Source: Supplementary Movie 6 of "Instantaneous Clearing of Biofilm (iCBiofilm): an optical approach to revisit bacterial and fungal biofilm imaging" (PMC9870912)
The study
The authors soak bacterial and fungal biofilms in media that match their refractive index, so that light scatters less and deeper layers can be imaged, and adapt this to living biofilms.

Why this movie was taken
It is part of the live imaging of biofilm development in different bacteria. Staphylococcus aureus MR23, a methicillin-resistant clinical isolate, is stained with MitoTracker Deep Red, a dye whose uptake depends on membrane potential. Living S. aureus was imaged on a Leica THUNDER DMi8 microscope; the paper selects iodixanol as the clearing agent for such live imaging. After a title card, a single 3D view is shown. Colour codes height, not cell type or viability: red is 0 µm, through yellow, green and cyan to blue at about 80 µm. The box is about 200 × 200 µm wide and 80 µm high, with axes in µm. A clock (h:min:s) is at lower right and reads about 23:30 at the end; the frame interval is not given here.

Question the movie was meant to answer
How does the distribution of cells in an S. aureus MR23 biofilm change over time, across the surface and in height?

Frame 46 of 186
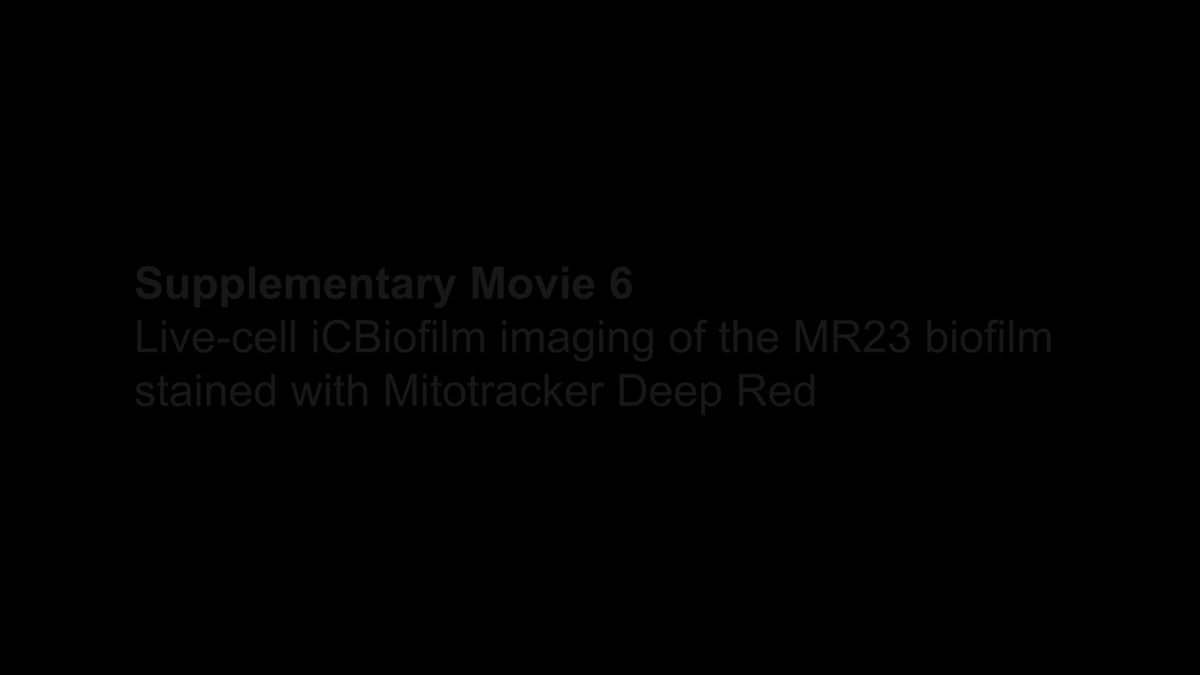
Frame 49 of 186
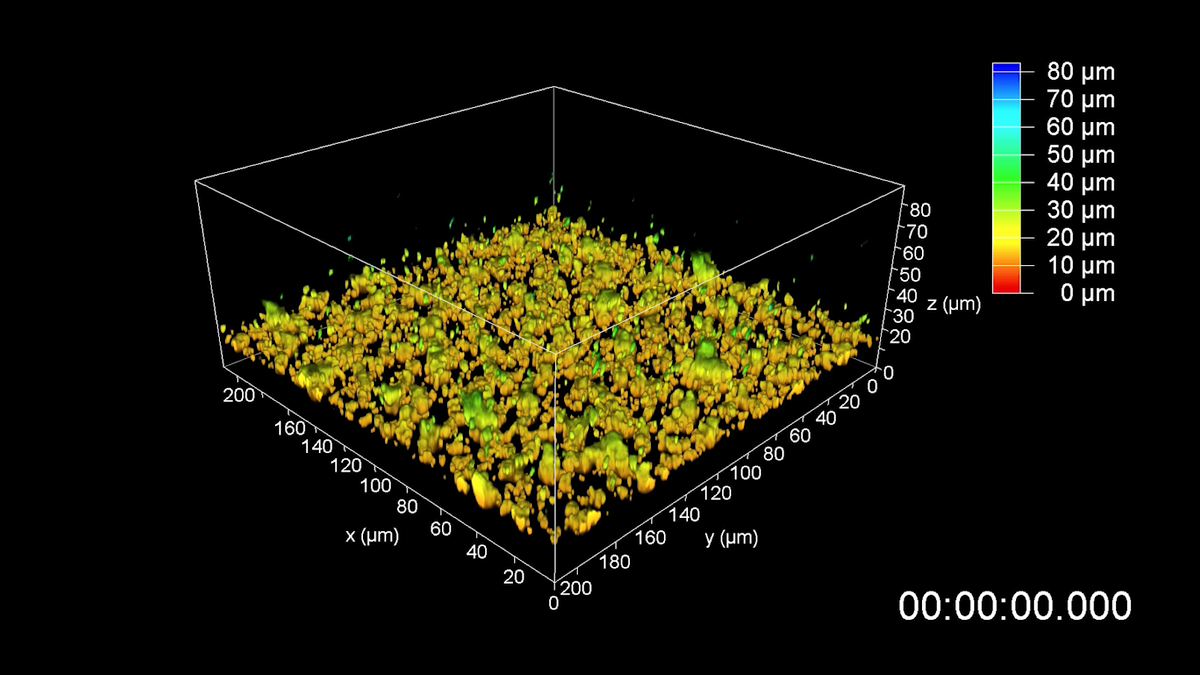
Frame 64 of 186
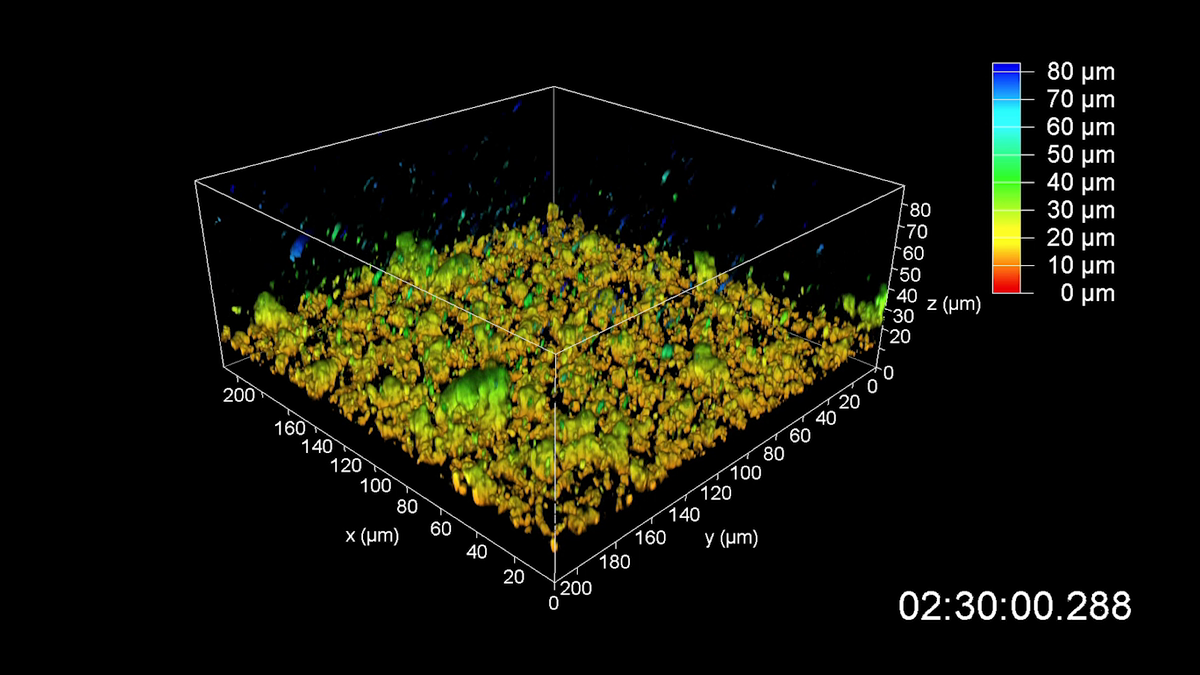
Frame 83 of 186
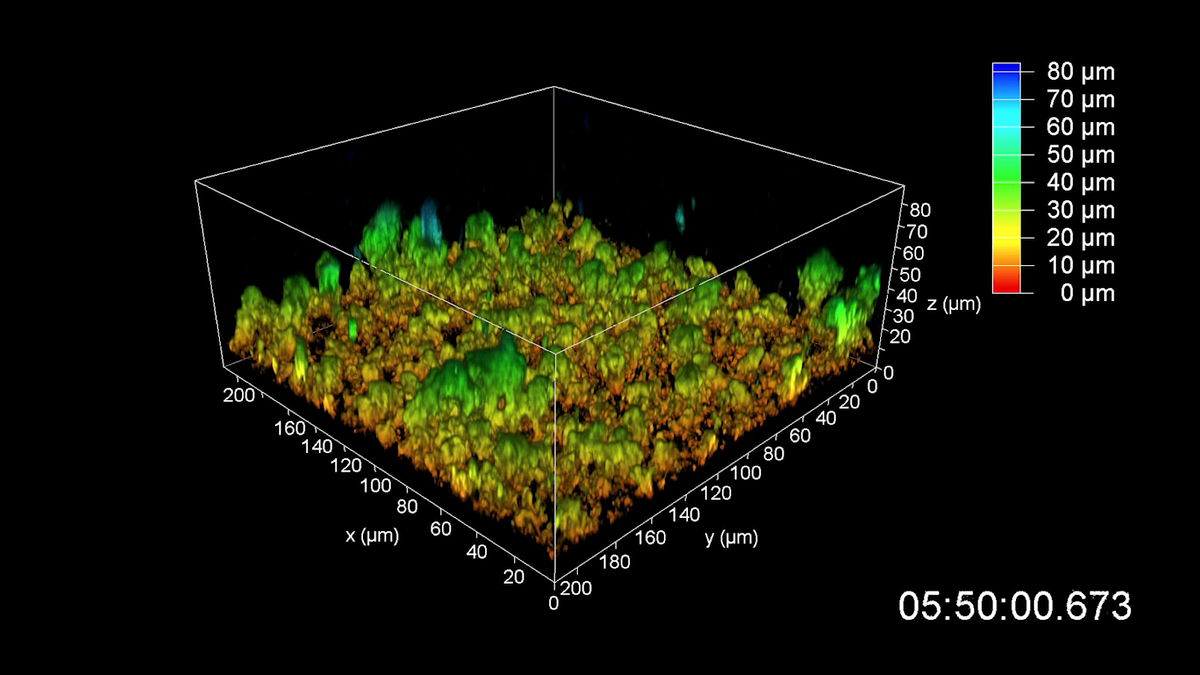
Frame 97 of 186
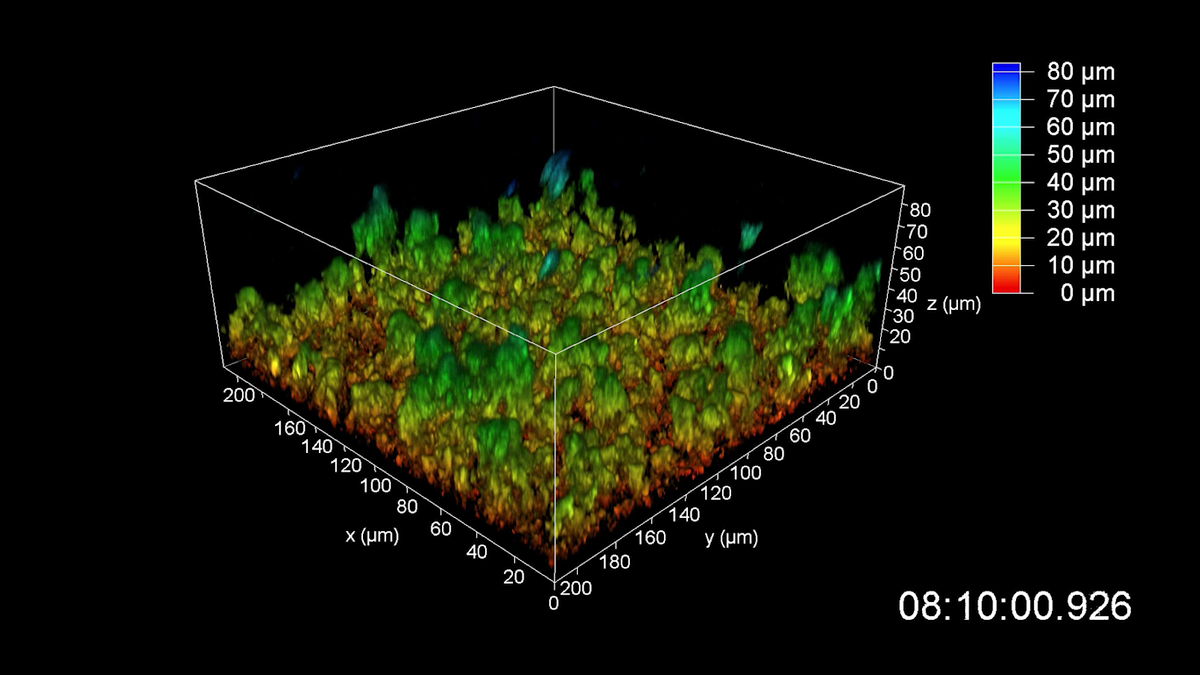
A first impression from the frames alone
Relief built in sudden steps by whole aggregates, alongside slow swelling of rooted clusters. Seen: the front clump's upper part doubles between 0:50 and 1:00. Masses tens of micrometres across appear at the right corner and left rear between 1:50 and 2:00. The left-rear mass stays, the right-corner mass leaves a smaller remnant that later enlarges, and other masses vanish by the next volume. Established: division cannot build tens of micrometres in ten minutes, and S. aureus cannot swim. Inference: many of the tallest mounds may have started as captured aggregates and then grown, so they may not be clonal. The share of biomass supplied this way is unknown.

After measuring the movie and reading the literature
Drifting clumps land and help build the biofilm
In one film of a Staphylococcus aureus biofilm, whole clumps of cells appear between one ten-minute picture and the next, and at four of the eight places checked by eye the added height stayed for at least 100 minutes, so the relief comes partly from arrivals and partly from growth, as the authors briefly state.

What cannot be settled comes first. No clump was seen touching down, because ten minutes separate the volumes; ancestry was not labelled; no rinsed control exists; and there is only one MR23 growth run.

What is seen is clear. Clusters on the glass swell slowly, and clumps absent ten minutes earlier appear on the film. The front clump nearly doubles its high area between 0:50 and 1:00 (1267 to 2478 screen pixels above 28 um). The left-rear mass appears between 1:50 and 2:00 (494 to 1657) and stays. The right-corner mass appears then too (15 to 2603), shrinks to 869, and the site later regrows past 3,000. A left-rear tower rises between 5:30 and 5:40 and stays, while a far-left arrival at 5:10 loses most of its gain (seen by eye).

The carpet does not shift from frame 52 to 104, so drift is not the cause. A detector for sudden rises that stay finds 28 large patches in the first ten hours and none with time reversed; later it finds one. Growth can also trip it, so 28 is a ceiling. Of eight strips viewed, six are clear arrivals and two are ambiguous; four of the six keep their height ten volumes later. Another 62 large bodies were there for one volume only, so most visitors do not stay.

The best account, an inference, is that drifting aggregates sometimes stick. Division is too slow and S. aureus does not swim (established knowledge). Whether the clumps formed in the liquid or broke from biofilm elsewhere is open.

The first reader went further, proposing that many of the tallest mounds began this way. I find tall relief beginning in a step at two sites, against 27 height maxima near frame 104; the front clump existed at the start, and several interior mounds rose only gradually. Step footprints cover 24-28% of the final tall screen area, up to 44% with a looser cut; this is one view, not biomass. Mixed ancestry remains a guess.

None of the three other growth movies viewed clearly repeats it, though two are at three times coarser scale and were not measured.

The authors already state that microcolonies expanded while planktonic and aggregated cells accumulated above the biofilm, and Supplementary Fig. 6 shows this run. Landed aggregates building tall structures is known in Pseudomonas, and passing clumps in S. aureus under flow. What is left is the step timing at a few sites: real, but small.

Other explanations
1. Growth in place only. For: steady enlargement between steps; front cluster existed at time zero. Against: doubling in 10 min and masses absent one volume before. Likelihood as sole cause 0.03.
2. Pieces torn from neighbouring biofilm and moved by convection or stage motion, rather than aggregates formed in the liquid. For: S. aureus under flow is known to form rolling or unanchored clumps; cells were washed once before imaging, so clumps had to form or detach later. Against: I saw no matching pit, but I did not search for one systematically. Likelihood as main source 0.3; it is still aggregate capture.
3. Rendering, focus or rescaling artefact. For: 3D rendering, axial stretch of bodies, brightness falling over the run. Against: local steps, zero carpet shift, 28 forward to 0 reversed. Likelihood as sole cause 0.04. Axial stretch does exaggerate heights.
4. Advancing edges of swelling mounds counted as steps. For: perspective view; f85 and f93 are ambiguous; the reversed test cannot exclude it. Against: the six clear cases show new bodies. Likelihood that it makes up more than half of the 28: 0.35.
5. Dye signal switching on in pre-existing dim cells. Against: silhouettes are new and some bodies float free. Likelihood 0.03.

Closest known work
Nearest: PMC4807362 (opened passages): Pseudomonas aeruginosa; aggregates landing on a surface come to dominate local biofilm and leave a large structure after 24 h. Same idea of aggregate-seeded mounds, with lineages told apart; differs in species, flow cell and preformed aggregates.
- PMC9870912 (opened): source paper; same movie, same two processes named; does not resolve steps or seeding.
- PMC6637047 (opened passages): S. aureus under flow; large unanchored agglomerations appear for one or two frames and vanish, others anchor. Like the passing masses here; differs in flow.
- PMC8388712 (opened passages): S. aureus biofilms started from synovial-fluid aggregates or single cells; similar 24 h biomass and thickness; end-point imaging.
- PMC4070908 (opened passages): static S. epidermidis; floating aggregates settle to the tube bottom; no time-lapse of a surface film.
- PMC3399816 (search abstract only): S. aureus planktonic aggregates from early exponential phase.
Left as new: only the single-step timing and retention of a few arrivals in one MR23 run without flow.

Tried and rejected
Tests the strong claim needs and that cannot be run here: two-colour ancestry, imaging every 30-60 s, rinsed against unrinsed wells, and the raw z-stacks for biomass. A first script failed on a missing library. My first left-rear and far-left boxes missed their targets and were redrawn. A per-mound step measure was rejected because mounds seen against black jump from zero when their silhouette crosses the window, so its 30-47 um steps are false. In the same table several interior mounds have best steps of only 3-8 um, which fits gradual growth there. Field-total height counts mix passing bodies with landed ones. Three literature searches found nothing closer.

